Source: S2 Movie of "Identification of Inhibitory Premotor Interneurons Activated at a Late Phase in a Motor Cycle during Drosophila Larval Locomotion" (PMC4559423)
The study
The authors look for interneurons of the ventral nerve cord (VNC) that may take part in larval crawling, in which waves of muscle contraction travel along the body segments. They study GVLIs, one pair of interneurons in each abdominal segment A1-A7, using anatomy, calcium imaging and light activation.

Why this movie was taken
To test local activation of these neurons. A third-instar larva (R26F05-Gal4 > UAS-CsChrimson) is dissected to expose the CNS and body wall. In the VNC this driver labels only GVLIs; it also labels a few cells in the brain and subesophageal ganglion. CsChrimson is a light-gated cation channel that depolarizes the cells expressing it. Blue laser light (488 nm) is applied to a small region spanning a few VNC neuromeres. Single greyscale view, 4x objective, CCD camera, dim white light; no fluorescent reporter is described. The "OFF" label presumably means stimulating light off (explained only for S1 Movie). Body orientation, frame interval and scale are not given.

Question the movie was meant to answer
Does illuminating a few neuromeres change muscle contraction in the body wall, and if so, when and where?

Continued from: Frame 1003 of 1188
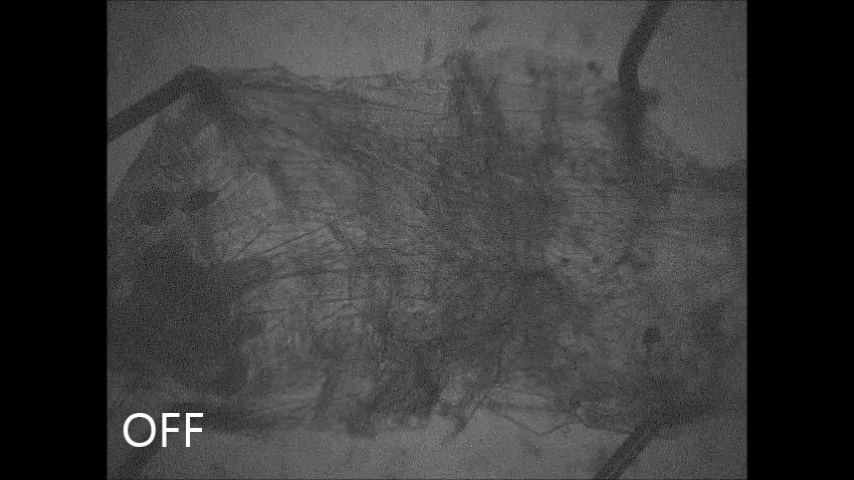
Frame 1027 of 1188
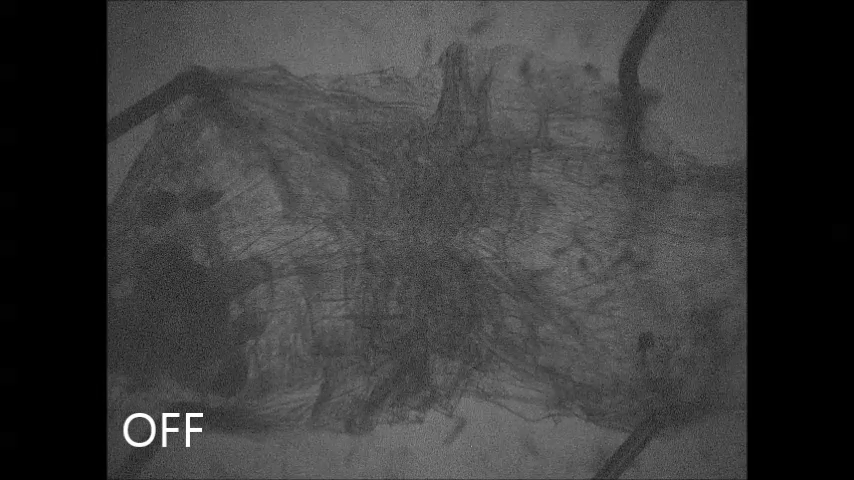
The circuit carries the forward-type wave onward through the midbody with no stalling and no stimulating light. The dense band of shortened muscle moves toward the VNC by about a segment's width in these 24 frames, which takes it past the place where the lit wave stopped. Both flanks take part. The trailing muscle re-extends as the front advances: a pale wedge opens first at the midline and then widens, and strands on one flank are drawn into oblique lines behind the band. On the opposite flank, the free edge bunches into a taller, sharper peak.

Motor bursts are therefore probably ending in one neuromere while the next is recruited. Under light the band instead held its place for about 140 frames, and for more than 100 after the light ended. That contrast strengthens the case that GVLI activation arrested propagation, although spontaneous waves may also fail. Most muscle beside the VNC remains extended, so entry there is still unproven.

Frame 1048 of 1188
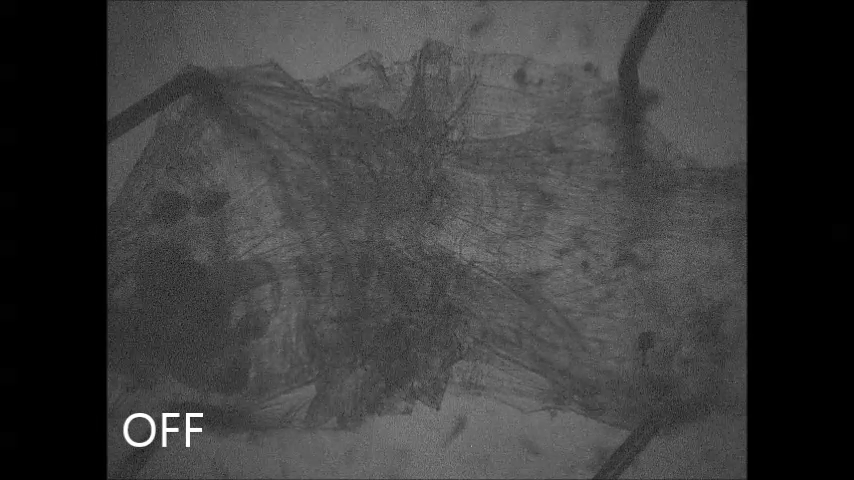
The circuit now recruits the muscle ahead of the midbody, so the forward-type wave enters the segments approaching the VNC without stimulating light. The contracted band's leading border moves headward on both flanks, darkening muscle that was still extended at frame 1027 and leaving a narrower pale strip beside the VNC process. The band's trailing border withdraws by about a segment's width at a fairly steady pace. Behind it, muscle lengthens from the midline outward and curved segment borders reappear, so motor output there has probably ended, helped by elastic recoil. One flank's free edge buckles into a new peak ahead of the band, as shortening muscle gathers the slack cuticle.

Muscle that stayed extended during the lit stall is therefore probably being recruited here, which fills the gap left in the last note. This strengthens the case that GVLI activation suppressed anterior motor output, perhaps through premotor inhibition, but spontaneous variation between waves remains possible. The muscle closest to the VNC has not yet clearly shortened.

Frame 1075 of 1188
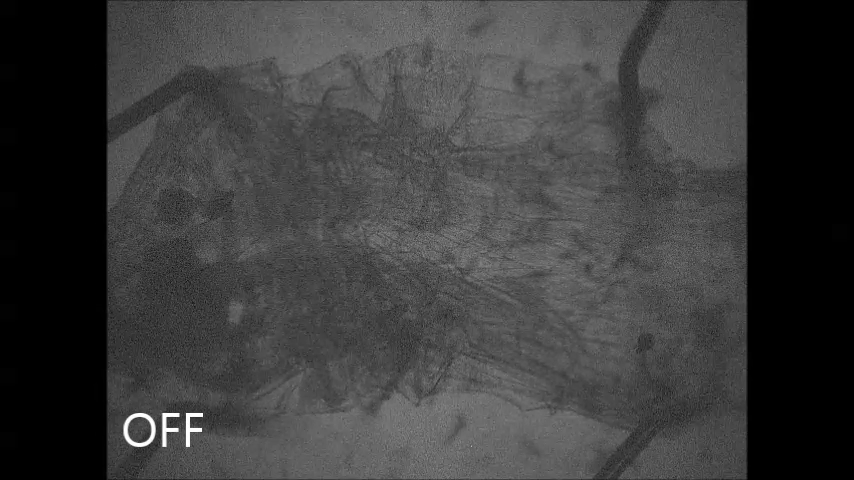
The forward-type wave now runs into the segments beside the presumed VNC, completing without stimulating light the step that failed under it. The pale strip of extended muscle next to the VNC process narrows steadily, fastest in the middle of the interval, until contracted muscle reaches and partly obscures the process. On the other flank, darkening reaches the tissue near the two round bodies. Behind the front, the pale midline wedge pushes headward and one flank re-extends, while the flank beside the process stays dense longer, either from lasting motor output or slower recoil.

The anterior motor neurons and muscles can therefore still contract, as they did in the first wave, so damage or pinning alone does not explain the stall. A temporary block by GVLIs that spares the next cycle is the better explanation, though this remains one lit wave against two unlit ones.

A bright patch also emerges gradually near the base of the process and persists with the label OFF, as it did when the first wave reached this region. It is probably a gap opened by pulled tissue, unlike the brief, regularly recurring laser glint.

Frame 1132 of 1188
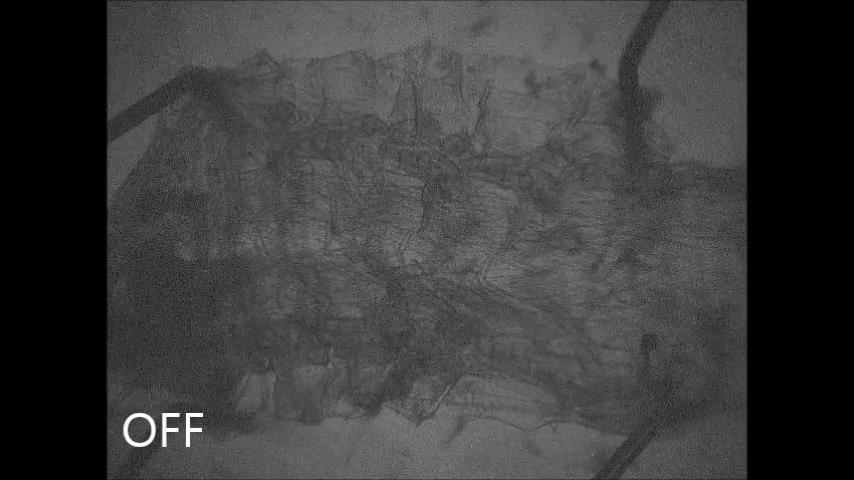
The unstimulated forward-type wave finishes its run: contraction withdraws into the presumed head end while the segments beside the VNC relax. Muscle there lengthens first near the midline, where borders of successive segments reappear. The flank beside the VNC process stays dense until about mid-interval, then pales quickly and its free edge spreads outward. Its slowness in the last note was therefore delayed release, from either longer motor firing or slower recoil.

Tissue around the two round bodies darkens until they are hard to distinguish, so the most anterior muscles are probably shortening last, although folding or defocus could contribute. An oblique dark strip remains in the midbody of the slower flank, probably slack tissue rather than active contraction, as after the first wave.

The bright patch vanishes as this flank re-extends, supporting a gap that opened and closed with tissue movement. Anterior motor neurons have now completed recruitment and release without light, which fits a GVLI block confined to the earlier wave, still from a single lit wave.

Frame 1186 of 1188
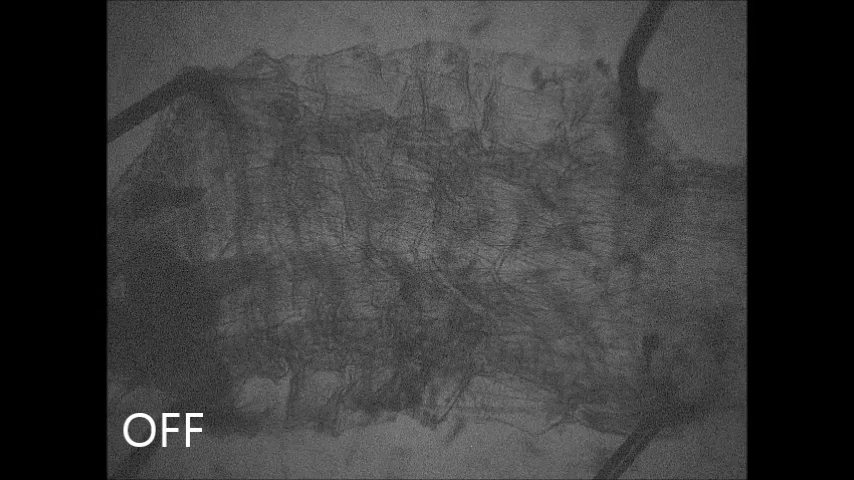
The anterior muscles finish relaxing and the motor circuit goes quiet, still with the label OFF. Early in the interval, muscle beside the presumed VNC lengthens, widening the pale flank patches there. Segment borders sharpen, and the dark VNC process comes back into clear view. Midbody folds slide slightly tailward, as expected when headward pull ends and stretched cuticle recoils. After roughly mid-interval the tissue hardly moves, and no new contraction starts at the tail. Motor output is therefore probably low or steady, resembling the pause after the first wave.

The oblique dark strip in the midbody of the slower flank persists through this quiet period, which again suggests slack, folded tissue, although low tonic contraction remains possible.

The unlit wave has thus run to completion and released, like the first, whereas the lit one arrested in the midbody and did not resume after the light. This fits GVLIs curbing motor output and blocking propagation, but one lit wave against two unlit ones, without a light-only control here, cannot exclude spontaneous failure or an effect of the light itself.

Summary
No time scale is given, so times are frame numbers. Motor neurons in successive VNC neuromeres fire in turn, so muscle contraction passes along the opened body wall while the segments behind relax, helped by elastic recoil. A spontaneous wave, probably tail to head, is under way at frame 1, reaches the segments beside the presumed VNC by about 115 and releases by about 155. After a pause, the tail contracts (from about 281), before any likely stimulus. The ON label and a recurring glint at the VNC begin near 380; a small body-wide shift around then cannot be assigned to the light. The contraction enters the midbody at about 500-511 and then arrests, while segments beside the VNC stay extended. Light ends near 655, yet the band keeps its place until about 775, when a new tail contraction pulls it open. That wave crosses the midbody (1003-1048), enters the segments beside the VNC (1075), releases them (1132) and leaves the body wall quiet (1186).

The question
The movie answers partly. Illumination did not visibly contract or relax the whole body. Its likely effect was local and dependent on wave position: the wave advanced through the rear and then arrested in the midbody, leaving the segments beside the VNC unrecruited. Both waves without light went through, one before and one after. This fits GVLIs suppressing motor output in the lit neuromeres, and the suppression had lifted by the next cycle. The arrested wave itself did not resume when the light ended. The paper's second example behaves the same way: a wave arrests under light, stays put for about 80 frames after it, and the next wave passes. Limits are one lit wave here, no light-only control in this movie, uncertain matching of lit neuromeres to segments, and light on and off times known only to within the glint's cycle of about 33 frames.

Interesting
1. The arrested wave was cancelled rather than paused: after light-off the band held for more than 100 frames, with only modest shortening ahead, and the next cycle began at the tail. Perhaps a wave that misses its hand-over to the next segment loses its drive while the rhythm generator resets. Moderately sure, since both examples show it; unsure of the cause. Test: vary light timing and duration over many waves, with light-only controls, and measure when the next wave starts.

2. The held band may not have been active muscle. Dark folds also persisted in the quiet pause after the first wave (169-281), and both were opened by the next tail contraction. Darkness could thus mark slack tissue that nothing has pulled flat, or the motor neurons behind the block could have kept firing. Low confidence either way. Test: record motor neurons or muscle calcium on both sides of the lit region during and after the light.

3. The same flank lagged in both tail contractions (379, 958), and the opposite flank, beside the VNC process, released late in both full waves (169, 1132). This could be a left-right motor difference, but uneven pinning is at least as likely. Test: re-pin the preparation or record both sides' nerves.

